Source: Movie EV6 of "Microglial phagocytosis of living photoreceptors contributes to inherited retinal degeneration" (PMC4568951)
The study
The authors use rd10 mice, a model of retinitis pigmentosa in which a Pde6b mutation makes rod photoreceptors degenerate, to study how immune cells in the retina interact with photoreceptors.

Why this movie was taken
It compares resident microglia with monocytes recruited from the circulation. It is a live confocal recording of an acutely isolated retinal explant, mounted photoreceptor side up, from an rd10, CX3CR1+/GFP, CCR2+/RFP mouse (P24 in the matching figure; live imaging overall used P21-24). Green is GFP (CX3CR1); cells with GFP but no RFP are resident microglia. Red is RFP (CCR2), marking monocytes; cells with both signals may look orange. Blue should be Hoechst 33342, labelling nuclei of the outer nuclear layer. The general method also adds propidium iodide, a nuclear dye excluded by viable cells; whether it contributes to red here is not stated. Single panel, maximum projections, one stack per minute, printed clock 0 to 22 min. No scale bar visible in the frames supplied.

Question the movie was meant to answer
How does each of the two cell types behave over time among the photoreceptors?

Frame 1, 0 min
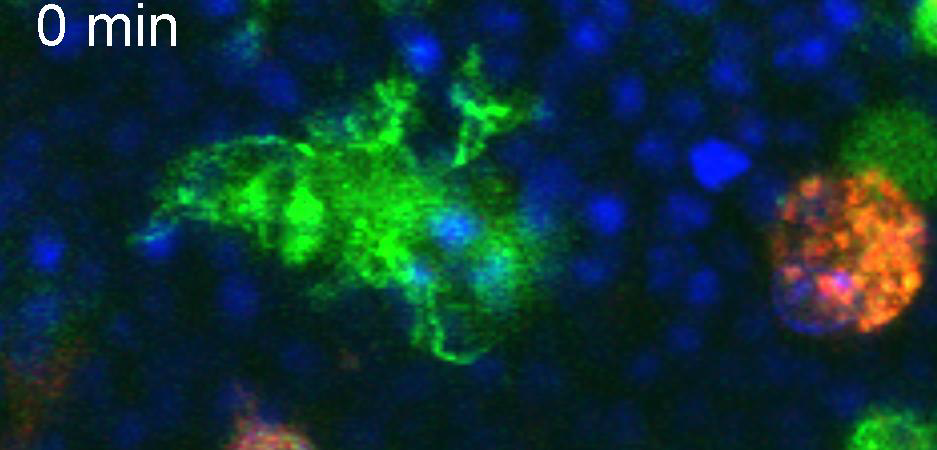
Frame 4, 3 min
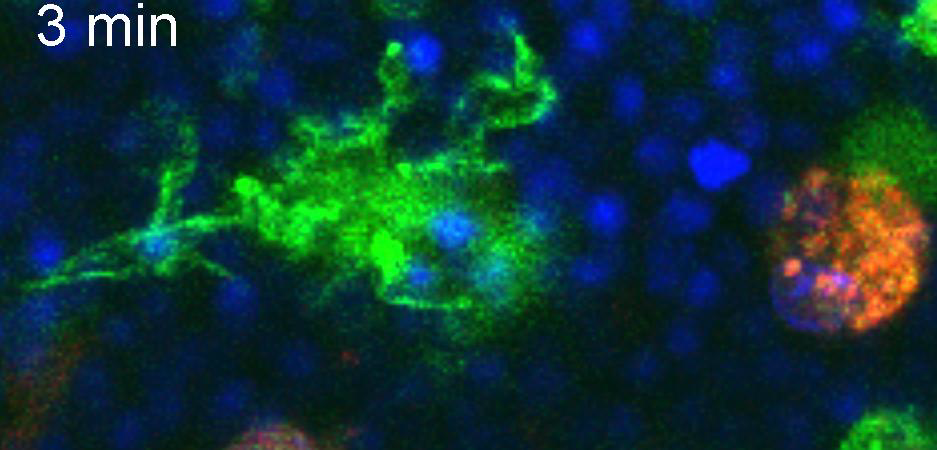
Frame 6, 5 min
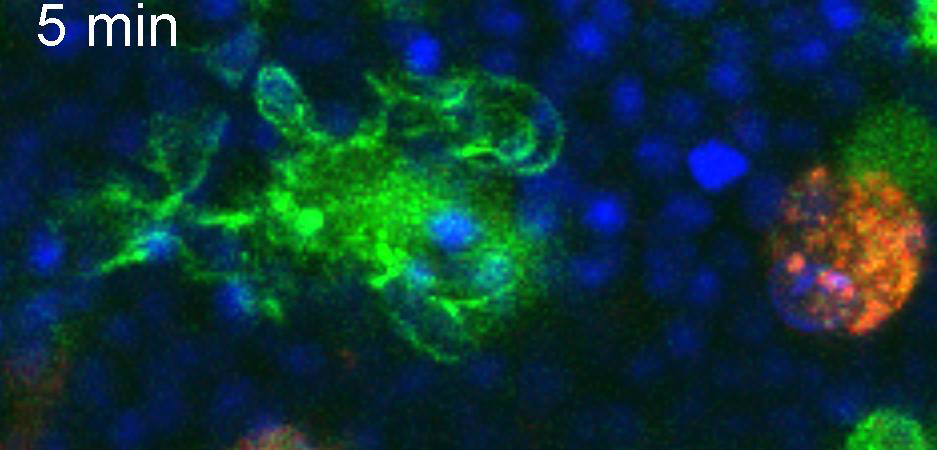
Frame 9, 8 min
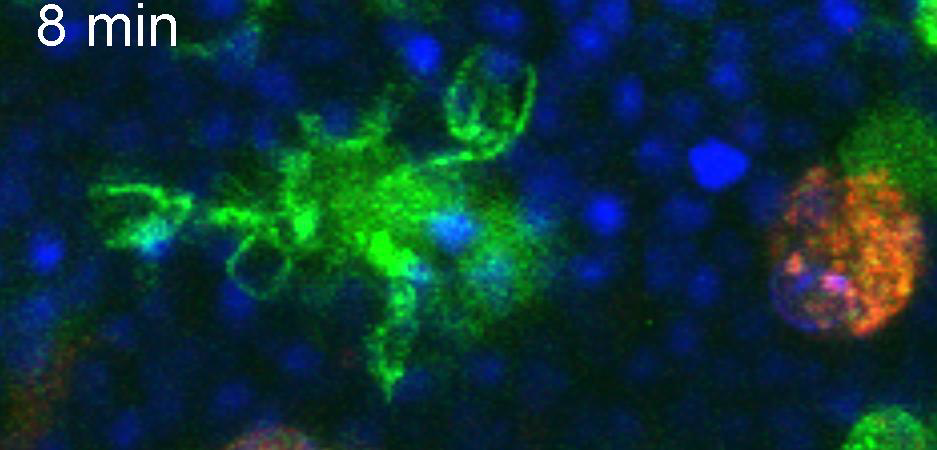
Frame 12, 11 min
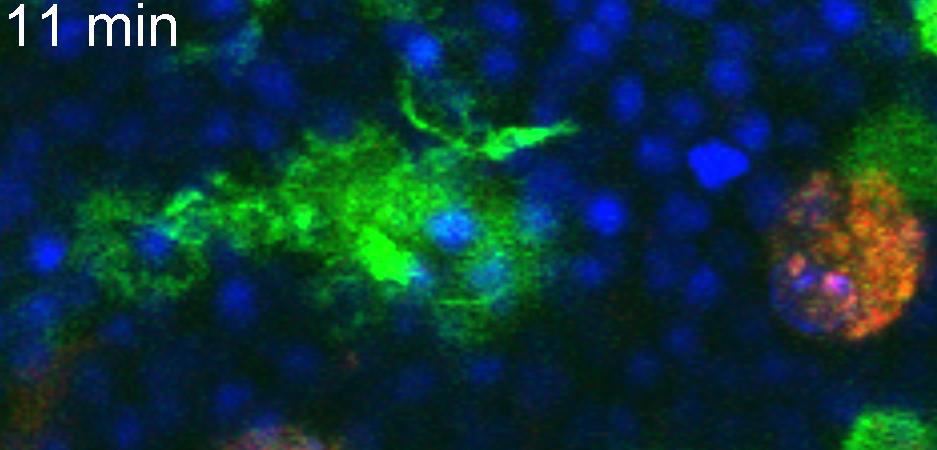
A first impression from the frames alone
One part of the microglial body is smooth, diffuse, holds several nuclei and makes few protrusions of its own; it may be a laden soma or a second cell. Seen: the textured, ruffling part of the cell adjoins a rounder, diffuse GFP region. Several Hoechst-stained nuclei overlap this region and keep their arrangement for 22 min. Its outer margin facing the monocyte sends out no clear process, although sheets arise from its borders and pass over it. Inference: it could be the soma with rods engulfed before recording, a deeper part of the cell, or a second round GFP-positive cell beneath, like the hazy one beside the monocyte. If the nuclei are cargo, completed uptake is already present and the cell samples while digesting. If it is a second cell, the 'one microglia' reading changes.

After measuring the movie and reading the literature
Blurry quiet side of an eating microglial cell
In one busy retinal immune cell, one side stays blurry and still while the rest throws out sheets, but the nuclei seen over it look and move like ordinary neighbours and other such cells also have quiet edges, so nothing shows that it holds eaten cells or is a second cell.

The test that would decide this, a side view through the z-stack, cannot be run: every movie supplied is a projection or has no depth information. What follows is one cell, seen in all 23 frames.

The appearance is real. One side of the Movie EV6 microglia is a diffuse lobe over several Hoechst-stained nuclei. It has about half the persistent texture of the neighbouring body, and its rim fades over about 42 pixels where a sharp GFP edge takes 9. Away from its flanks the rim moves little; its one apparent excursion is an isolated single-frame signal. Sheets from the lower flank do cross over the lobe. The textured body is nearly as steady as the lobe; the processes carry the motion.

The reading as eaten cargo is not supported, though not excluded. The lobe holds five nuclear peaks; 97% of comparison windows hold as many or more. The three clear nuclei are stiller than most non-GFP nuclei, but similar to the ten bright ones. None of three shows a GFP hollow, while the test does find one over an engulfed nucleus in Movie EV2 and over cups here. In a projection, GFP above or below could fill a hollow.

I infer a deeper or tapering part of the same cell, at 0.55. The textured body is nearly empty of Hoechst, so the cell's own nucleus probably lies at the lobe, and GFP appears continuous. One result goes against this: the lobe dims to 0.79 of its start and the body to 0.90, while two other GFP cells brighten slightly. Field-wide bleaching therefore fails; local focus change or a second cell could explain it. I keep 0.14 for a second cell and 0.28 for cargo.

Quiet edges are not special. Cells in four of five other movies have directions in which the margin hardly moves, by a rough automatic test; the fifth migrates. A separate diffuse lobe was not evident in any of the five by eye.

The paper shows this cell in Fig EV3C and calls it one microglia, without comment on the lobe. It reports laden bodies with several nuclei and probing during phagocytosis. A follow-up reports engulfed photoreceptors moving toward the soma, and zebrafish microglia bring phagosomes to a lysosome-rich soma. A laden body with sampling processes is already known. What remains here is an undescribed appearance in one cell, with its cause untested.

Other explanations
1. Soma laden with rods engulfed earlier, about 0.28. FOR: paper counts about 2 phagocytosed photoreceptors per microglia at P24 and shows nucleus-bearing phagosomes on one side of a dense GFP body (Fig 3B, E) and many-phagosome cells (Fig 1J-K; Fig EV2B). AGAINST: hollow 0 of 3, no excess nuclei. Neither excludes cargo: GFP above or below fills a hollow, and some of the 5 nuclei could be cargo. Immobility favours neither.
2. Second GFP-positive cell beneath, about 0.14. FOR: size like the monocyte and separate fading. AGAINST: no closed boundary and no clear second large nucleus; both weak in projection.
3. Artefact of bleed-through, saturation or compression, about 0.03. GFP does not rise with Hoechst outside the cell (slope -0.003). Central nucleus is saturated, so its 42 px size is unreliable.

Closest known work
Nearest: PMC4568951 (source; passages and figures opened). Same model and same cell; laden amoeboid bodies and probing during phagocytosis. Left as new: only a description of the blurred quiet lobe in 1 cell, with no established meaning.
PMC4958518 (passages opened): same model, live explants; engulfed photoreceptors move toward the soma. Passages read do not describe a quiet side.
PMC9674339 (passages opened; abstract opening): zebrafish microglia; phagosomes form at branch tips or at the soma, lysosomes mostly in the soma; one neuron engulfed at a time. Different animal.
PMC4553390 (passages opened): zebrafish; phagosome-like structure resolved only by 3D rendering, the same projection limit.
Other papers in checks seen as titles or openings only.

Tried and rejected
Crude texture ratio: noise-dominated, failed, replaced by adjacent-frame covariance. Immobility as proof of cargo: rejected. Nuclear size to identify the microglial nucleus: saturated. Field-wide bleaching as the cause of haze fading: rejected, two other GFP cells do not fade. EV3 cargo tracking jumped between objects and was not used; EV3 hollow at guessed positions -18 to -21; at the guessed EV2 soma position -40 to -48. Fixed-centre sector test fails for the migrating EV5 cell. First script failed on an import.

